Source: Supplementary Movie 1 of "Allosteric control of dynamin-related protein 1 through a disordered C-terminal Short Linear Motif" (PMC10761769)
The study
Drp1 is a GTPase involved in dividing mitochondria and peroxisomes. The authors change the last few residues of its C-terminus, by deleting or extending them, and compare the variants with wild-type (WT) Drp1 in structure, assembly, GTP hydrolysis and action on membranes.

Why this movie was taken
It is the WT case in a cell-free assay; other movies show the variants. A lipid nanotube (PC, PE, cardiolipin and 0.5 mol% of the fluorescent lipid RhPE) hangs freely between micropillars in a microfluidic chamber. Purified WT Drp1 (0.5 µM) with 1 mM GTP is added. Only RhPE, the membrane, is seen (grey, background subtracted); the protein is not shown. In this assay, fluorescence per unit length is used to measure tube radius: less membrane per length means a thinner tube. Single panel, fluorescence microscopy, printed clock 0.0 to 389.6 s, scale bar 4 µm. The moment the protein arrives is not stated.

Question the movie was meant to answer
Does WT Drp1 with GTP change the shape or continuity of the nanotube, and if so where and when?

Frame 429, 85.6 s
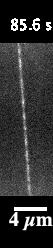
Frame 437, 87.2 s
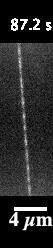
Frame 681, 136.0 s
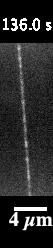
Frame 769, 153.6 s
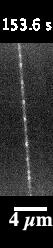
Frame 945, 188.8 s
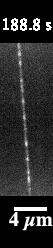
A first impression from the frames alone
The tube seems to switch from exporting lipid to holding it in bulges. Seen (values from the notes): until about 95 s the necks deepen while the wider segments stay near their starting RhPE and total RhPE falls by a quarter. Later the total is flat, yet contrast grows: bulges rise to about 1.3-1.6 times their start while necks fall from about 0.5 to 0.45. Established: a bare tube open to a reservoir takes a radius set by tension and bending stiffness, so open bulges should stay at the starting radius unless tension changes. Inference: early bulges are in equilibrium with the reservoir, whereas later ones may be sealed off by scaffolds that hinder flow of lipid or lumenal water. The alternative is a lasting fall in tension with bulges still open; if RhPE tracks radius, a 1.3-fold rise would need tension to drop to about 0.6 of its former value.

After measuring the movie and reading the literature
Drp1-squeezed tube: bulges swell, mostly in one jump
In one tube squeezed by wild-type Drp1, a quarter of the membrane leaves first and later the amount stays constant while many of the unsqueezed bulges swell, but two thirds of that swelling comes in one sudden jump at 150 s and nothing shows that the bulges are sealed off.

The decisive tests of sealing (bleaching a bulge, a lumenal dye, measured tension, a bare tube) cannot be run on these movies. What follows is from one wild-type tube and four comparison movies.

A hanging lipid tube joined to reservoirs is squeezed by Drp1. The first reader proposed that it first exports lipid, then traps it in sealed bulges. The numbers hold: membrane per length falls to 0.75 by about 95 s, then stays at 0.74-0.77. Unsqueezed segments keep their starting brightness until 149 s (1.03 against 1.04 for the bare tube, row-normalised) and later reach 1.37-1.41, while necks fall from 0.49 to 0.43. Not all bulges swell: 5 of 9 end above 1.2.

The timing was misread. Bulges do not change between 95 and 149 s. Two thirds of the swelling is one step at about 150.4 s, nine times the scatter of other late steps; the rest comes by about 235 s. Six of nine bulges take part. Tube width, texture and noise do not change, but some features shift 2-3 pixels, so a jolt or missing time is possible. The paper's kymograph shows the step without comment.

Sealing is not supported. After correction for moving edges, 4 of 6 basins between necks gain or lose more than a unit of membrane late in the movie, and 2 do not clearly change. A minor bulge fades from 0.81 to 0.49. Lipid therefore probably passes the necks; tracking of edges limits this to moderate evidence.

Other movies argue against scaffolds building a seal. In CT+ and WT+GIPC-1, bulges swell to 1.20 and 1.23 while total membrane is flat or slightly up, beginning when few necks exist; net loss comes afterwards. That is the reverse order, so loss-then-hold is seen in 0 of 4 other movies. The two deletion variants barely constrict or swell.

The ordinary explanation fits: with the total constant, necks cover more length (0.46 to about 0.53) and tighten, and the displaced membrane collects in what is left, whose mean rises from 0.89 to 1.03. Dynamin is already reported to bulge adjacent regions by area conservation, with free lipid diffusion. Why this tube lost membrane first, why loss stopped, and what caused the jump are unknown; a fall in tension is a candidate, not a measurement. A partial barrier towards the reservoirs is not excluded.

What is left as new is a time course for Drp1 and an unexplained jump in one tube.

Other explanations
1. Necks seal lipid in (first reader). For: flat total with swelling; a 2026 review caption says Drp1 can hinder lipid diffusion, though it also says frictional resistance at fission sites is not tested directly. Against: 4 of 6 basins change content, minor bulge fades; reverse order in CT+ and GIPC-1. About 8%.
2. Only lumenal water sealed. Not tested; my Poiseuille estimate for a 12 nm lumen, 1 um neck gives seconds (inference). About 5%.
3. Outside fall in tension with bulges open to the reservoir. For: 6 of 9 bulges jump together; total rises slightly, 0.739 to 0.763. Against: total flat otherwise, 3 of 9 do not jump. About 17% as the whole explanation; it may also cause the jump within the best explanation.
4. Recording gap or splice. For: abrupt step, 2-3 row shifts. Against: continuous clock, unchanged width, texture and noise. About 25% for the jump itself; the states before and after remain real.
5. Focus, bleaching or display scaling alone. Against: widths constant, late total flat, necks fall as bulges rise. About 5%.

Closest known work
Nearest: PMC6281616 (EHD1, 2018; passages opened). It says dynamin constriction bulges adjacent regions because membrane area is conserved, and that lipids diffuse freely on tubes with dynamin scaffolds. Left as new: the same reciprocal change measured over time for Drp1, the loss-then-hold order in one tube, and the jump.
PMC6286342 (Drp1 on tubes, 2018; passages opened): constriction, relaxation and cutting; no bulge budget in those passages.
PMC12778047 (friction review, 2026; passages opened): scaffolds as barriers to lipid flow; Drp1 possible. It cites Ugarte-Uribe 2018, not opened.
PMC13534707 (Vps1, 2026; passages opened): tube dimmer under scaffolds.
PMC7479153 (GFP-Drp1, 2020; passages opened): constriction, no lipid budget found.
PMC5576516 (endophilin friction; abstract only).

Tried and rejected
Withdrawn from my first version: that CT+ bulges swell while total is falling. Row-normalised, they swell while total is flat and stay level while it falls. Also withdrawn: the uncorrected 40% basin gain; edge movement explains about half. Scale-bar rows were in the first profile, redone. First GIPC-1 trace was wrong, refitted. Box-fit heights of narrow bulges are unstable (up to 2.8), so not used. Refocus rejected by widths. Net gain at the jump is small and overlaps a background flash at 153.6 s, so not claimed. Literature search covers openly licensed papers only.

